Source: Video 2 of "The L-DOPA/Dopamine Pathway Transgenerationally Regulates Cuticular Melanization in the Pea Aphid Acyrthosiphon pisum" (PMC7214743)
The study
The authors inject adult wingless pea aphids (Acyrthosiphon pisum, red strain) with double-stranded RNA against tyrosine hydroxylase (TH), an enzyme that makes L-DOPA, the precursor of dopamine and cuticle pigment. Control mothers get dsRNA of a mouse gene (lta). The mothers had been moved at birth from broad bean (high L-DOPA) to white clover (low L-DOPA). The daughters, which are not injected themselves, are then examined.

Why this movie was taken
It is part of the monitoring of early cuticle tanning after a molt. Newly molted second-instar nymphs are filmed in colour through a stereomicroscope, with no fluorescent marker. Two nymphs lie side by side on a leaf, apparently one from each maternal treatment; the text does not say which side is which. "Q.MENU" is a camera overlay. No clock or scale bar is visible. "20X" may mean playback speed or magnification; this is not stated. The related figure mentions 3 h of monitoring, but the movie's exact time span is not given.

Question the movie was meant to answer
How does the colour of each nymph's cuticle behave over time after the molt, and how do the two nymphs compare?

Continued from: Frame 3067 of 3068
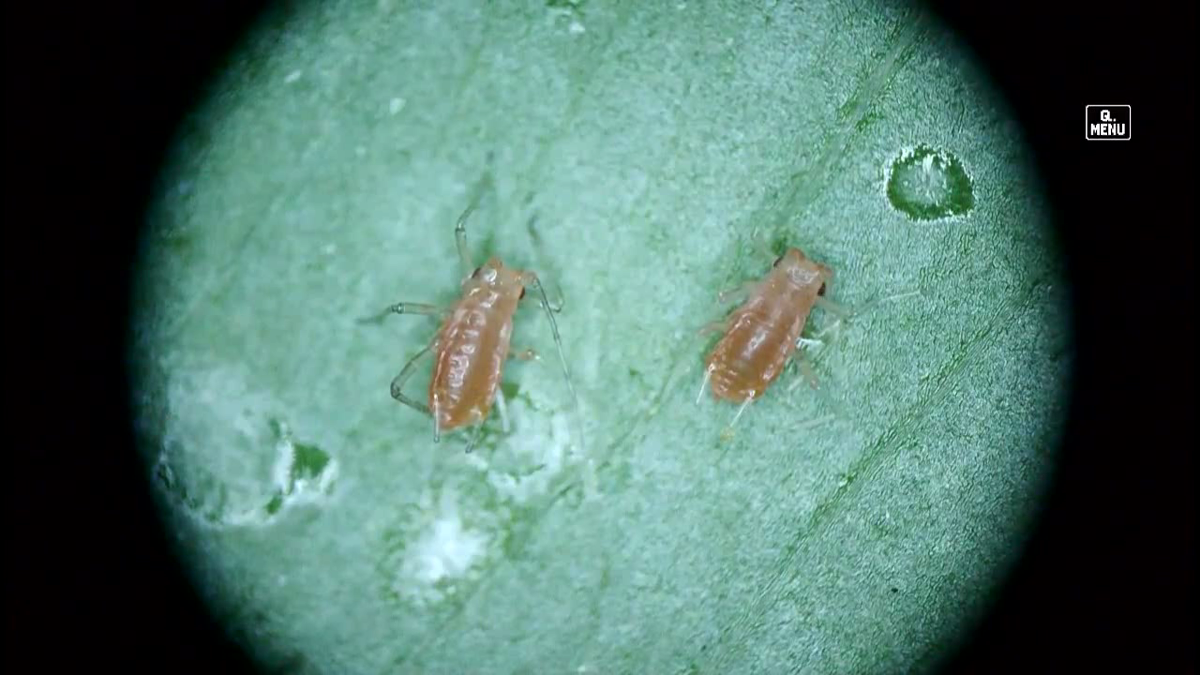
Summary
Insects tan new cuticle by supplying it with dopamine-derived catechols, which laccase oxidises into quinones that crosslink and colour its proteins. TH makes the L-DOPA that starts this route; in another bug with incomplete metamorphosis, silencing TH removes black cuticle pigment (PMC6600426). At frame 1 both second-instar nymphs have pale, translucent legs and antennae; the deeper trunk tint is probably carotenoid in tissue beneath. Both move early (1-106). The left nymph then alternates stillness with short shifts, standing quietly longest from about 1254 to 2787, resting or perhaps probing, before it steps and realigns (2787-2822). The right nymph shifts again at about 673-715 and 1680-1850.

The left nymph's appendages tan slowly. Its outer knees start about 10-20% darker than the leaf (109-211). The middle knee darkens first convincingly while its leg is still (785-1058); both knees then exceed a third (by 1254) and approach half (2787), deepening through the long stillness. Dark bands also appear at its antennal joints (2409). The right nymph's visible hind leg stays near 10% throughout.

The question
The movie answers it for these two animals. The left nymph tans progressively at its knees, outer leg segments and antennal joints; its head, trunk and cornicles show no convincing darkening. The right nymph shows no leg darkening, so the left is further along by 3067. Posture and lighting change the shade (2787-2822), but the knees stay dark in every later pose. Some right legs are tucked away, so that comparison is partial.

The same paper's labelled first-instar movie shows the same contrast: knees, leg ends and antennal joints of the control (lta) nymph darken, while the TH-line nymph stays pale, marked "after 2 hours". The left nymph here resembles that control and the right one the TH-line nymph, so this is their likely identity. It is an inference, since this movie carries no labels, and unequal molt times or individual variation remain possible with one nymph each. Magnifications differing as 50 to 20 would not fit how similar in size the nymphs look in the two movies, so "20X" is probably playback speed; no tanning rate follows without the recording details.

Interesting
First, tanning is local: the left nymph's knees and antennal joints darken while head, femurs and trunk stay light (1, 1058, 2409, 3067). The epidermis there may supply more catechols or laccase, or the cuticle may accept more. I am fairly sure of the pattern, not its cause. Calibrated imaging from a known molt time, with in situ hybridisation for TH and laccase, would test it.

Second, the darkening seems fastest in the first half and slower after about frame 1639. Catechol supply or laccase activity may fall after an early burst, or the signal may approach its limit; lighting makes my confidence moderate. Timed dopamine and laccase assays would separate these.

Third, paired cornicles stay pale in both nymphs. They disappear and return with body tilts (left at 91-151 and 2803-3067; right at 673-1058 and about 1777-1885), so there is no need to suppose that they unfold after the molt. Activity is also a poor guide to treatment: the left nymph shifts more here, but in the labelled first-instar movie the TH-line nymph is the one that wanders. Blinded tracking of many nymphs would be needed.

